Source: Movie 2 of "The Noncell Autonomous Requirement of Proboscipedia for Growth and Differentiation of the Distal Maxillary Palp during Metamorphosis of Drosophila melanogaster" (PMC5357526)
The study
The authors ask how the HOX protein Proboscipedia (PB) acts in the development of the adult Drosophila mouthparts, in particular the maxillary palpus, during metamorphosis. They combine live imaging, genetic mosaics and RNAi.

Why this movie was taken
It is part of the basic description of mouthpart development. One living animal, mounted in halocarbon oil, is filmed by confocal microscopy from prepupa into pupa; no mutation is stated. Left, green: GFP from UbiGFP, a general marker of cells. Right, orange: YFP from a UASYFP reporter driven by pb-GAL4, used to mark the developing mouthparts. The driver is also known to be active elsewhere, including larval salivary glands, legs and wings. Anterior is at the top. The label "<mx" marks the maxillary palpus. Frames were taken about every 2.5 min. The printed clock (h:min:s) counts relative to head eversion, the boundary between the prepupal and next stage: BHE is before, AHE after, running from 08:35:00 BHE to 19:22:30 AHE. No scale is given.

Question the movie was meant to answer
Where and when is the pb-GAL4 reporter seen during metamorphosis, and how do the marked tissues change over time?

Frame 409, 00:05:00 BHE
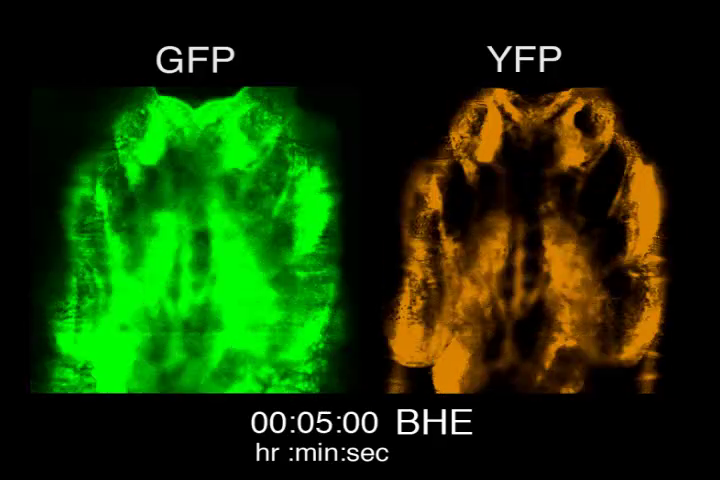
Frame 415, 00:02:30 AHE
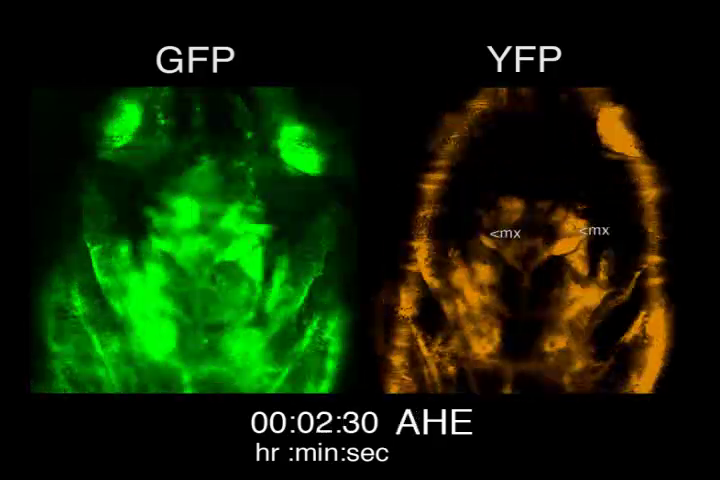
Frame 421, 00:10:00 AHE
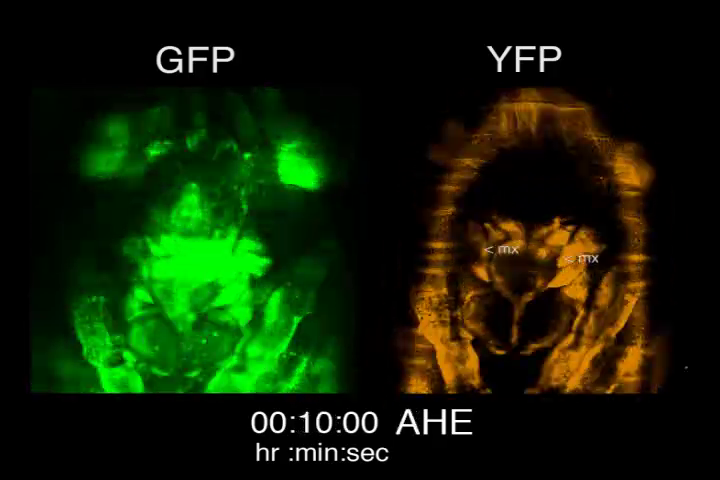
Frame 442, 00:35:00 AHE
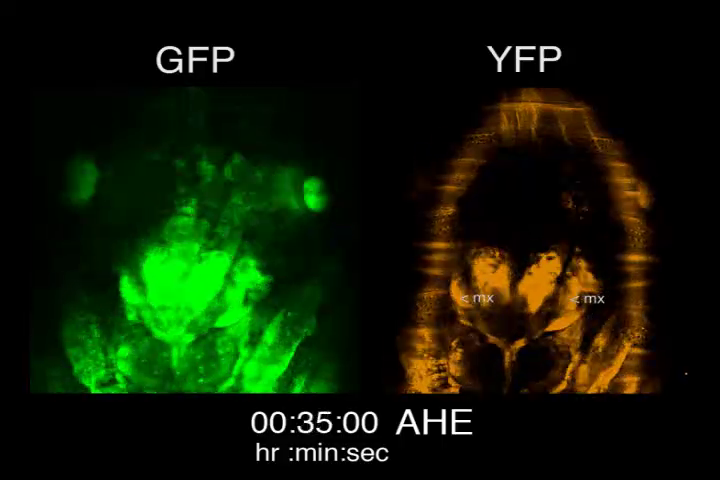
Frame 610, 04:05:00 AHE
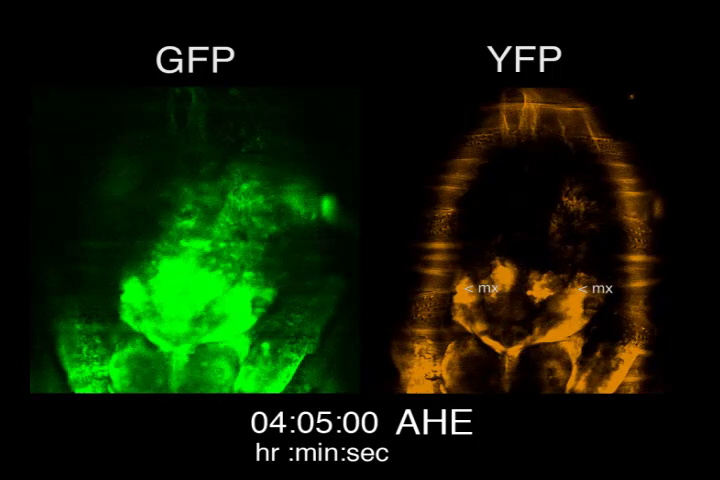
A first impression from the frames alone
Brightest YFP tissue in the head is probably salivary gland that enters at eversion, then vanishes one lobe after the other. Seen: two medial lobes are strongly YFP-positive by 00:35 AHE. They become ragged after about 2 h; one is lost by about 5:17 and the other by about 7:02 AHE, while the adjacent palps and V-shaped tissue keep their YFP. UbiGFP also thins there by 07:22. Established: larval salivary glands are destroyed by programmed death after head eversion, and pb-GAL4 labels them. Inference: eversion carries the glands into the head, where they die beside the forming mouthparts, so early head YFP is not all mouthpart. The staggered loss suggests that each gland dies on its own local schedule.

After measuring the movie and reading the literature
Dying salivary glands glow inside the new head
When the fly's head turns inside out, brightly marked larval salivary glands appear beside the forming mouthparts and fade there within about seven hours, as the source paper already reports; the left-right lag seen in one animal was not clearly seen in two others.

What was not tested comes first. No gland-only marker, full stack, death sensor or death-blocked animal exists in this material, so gland identity is inferred and death itself is not seen.

The larval salivary glands are the brightest pb-GAL4 tissue before head eversion. Two bright lobes stand between the young maxillary palps by 00:35 AHE, are notched by 1-2 h, and shrink away while neighbouring mouthpart tissue holds or gains YFP. The right lobe falls below a tenth of its area at 4.8-4.9 h and the left at 6.8-7.3 h, at three thresholds. The first reader's times are right. The claimed thinning of UbiGFP is not confirmed: it is weak, one-sided and depends on panel alignment in a saturated channel.

That the lobes are gland is well supported. They appear in 3 of 3 animals with strongly marked glands (main movie, Movie 1, Movie 4 wild type) and in 0 of 3 with weak or unmarked glands (Movie 4 pb mutant, two animals of Movie 3). In Movie 1 the glands stay in view through eversion, move forward and become the two lobes, with half-loss near 5 h. The negatives are imperfect. Mutant gland YFP was weak rather than absent, its medial UbiGFP was also lower, and Movie 3 has another driver and a shallower view.

The separate schedule for each gland is not supported. A lag of about 2 h is seen in 1 of 3 animals. Movie 1 ends in step, with a small early lag on the opposite side and partial clipping. Movie 4 has equal half-loss and 0.2 h difference at quarter-level, with a modest left residue later. In the main movie the left lobe re-brightens from 59 to 87 as it touches the palp, which suggests movement through the imaged depth. Against that, no global refocus is seen and the lag survives threshold changes, so a real lag in this one animal remains possible.

The paper already makes the main point: gland histolysis obscures the mouthparts for a few hours after eversion, and mouthpart spots appear as gland signal degrades (Figure 2I-K). The nearest other paper opened, PMC5345709, reports gland-GFP loss at 21-23 h after puparium formation at room temperature, compatible with the loss here. Only the lag is left as new, and it is one unrepeated case. Full-depth stacks of a gland-only reporter in many animals would settle it.

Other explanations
1. Mouthpart or palp-socket tissue losing expression (about 5%). For: the left lobe joins the palp at frames 679-724, and fixed pb-GAL4 tissue shows strong signal medial to the palps (Figure 4A). Against: ragged erosion, gland continuity in Movie 1, and no lobes in 3 of 3 animals with weak or unmarked glands.
2. For the lag only: tissue moving through the imaged depth, or uneven gland bulk on the two sides (about 70%). For: left re-brightens 59 to 87; no such lag in 2 of 2 other animals. Against: no global refocus, lag is robust to threshold, and Movie 4 right is slightly earlier too.
3. Bleaching, gain or clipping (under 2% for the loss). Against: neighbouring tissue stable or rising. Clipping can hide early decline.
4. Driver or reporter lost in living glands (about 3%). Against: shape erosion and spreading speckle. Not excluded, because GFP is saturated and its thinning was not confirmed.

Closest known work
PMC5357526 (opened; the source): same glands, place and time window of histolysis. Left over: only the left-right lag. PMC5345709 (opened) is the nearest other paper: gland-specific GFP in intact pupae, loss complete at 21-23 h after puparium formation at room temperature, with autophagy. Same process and compatible timing; differs in having no mention, in the passages read, of eversion carrying the glands or of left-right timing; its supplementary figures were not seen. PMC4434819 and PMC2990330 (abstracts only): gland histolysis and late gland-cell death. No paper on asynchrony of the paired glands was found in the open-licence titles and abstracts searched.

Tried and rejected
A check assumed the wrong frame interval; corrected. First Movie 4 boxes missed the lobes; redrawn. GFP boxes first used a 365 px offset; panel correlation gives 331-332 px and the remeasurement is weak and offset-dependent. The box sums called gland YFP in a check include other tissue; a check gives means and shows the mutant is weak, not empty. Movie 1 is partly clipped (20% left, 33% right at 3.0 h), so early asymmetry can be hidden there. In Movie 1 the image-right bright area lags by 0.4 h at the 75% level and by 0 at 10%, the opposite side from the main movie. Movie 3 box means fall only 109/103 to about 60-70 and include neighbouring wg tissue, so its lack of lobes rests on looking.

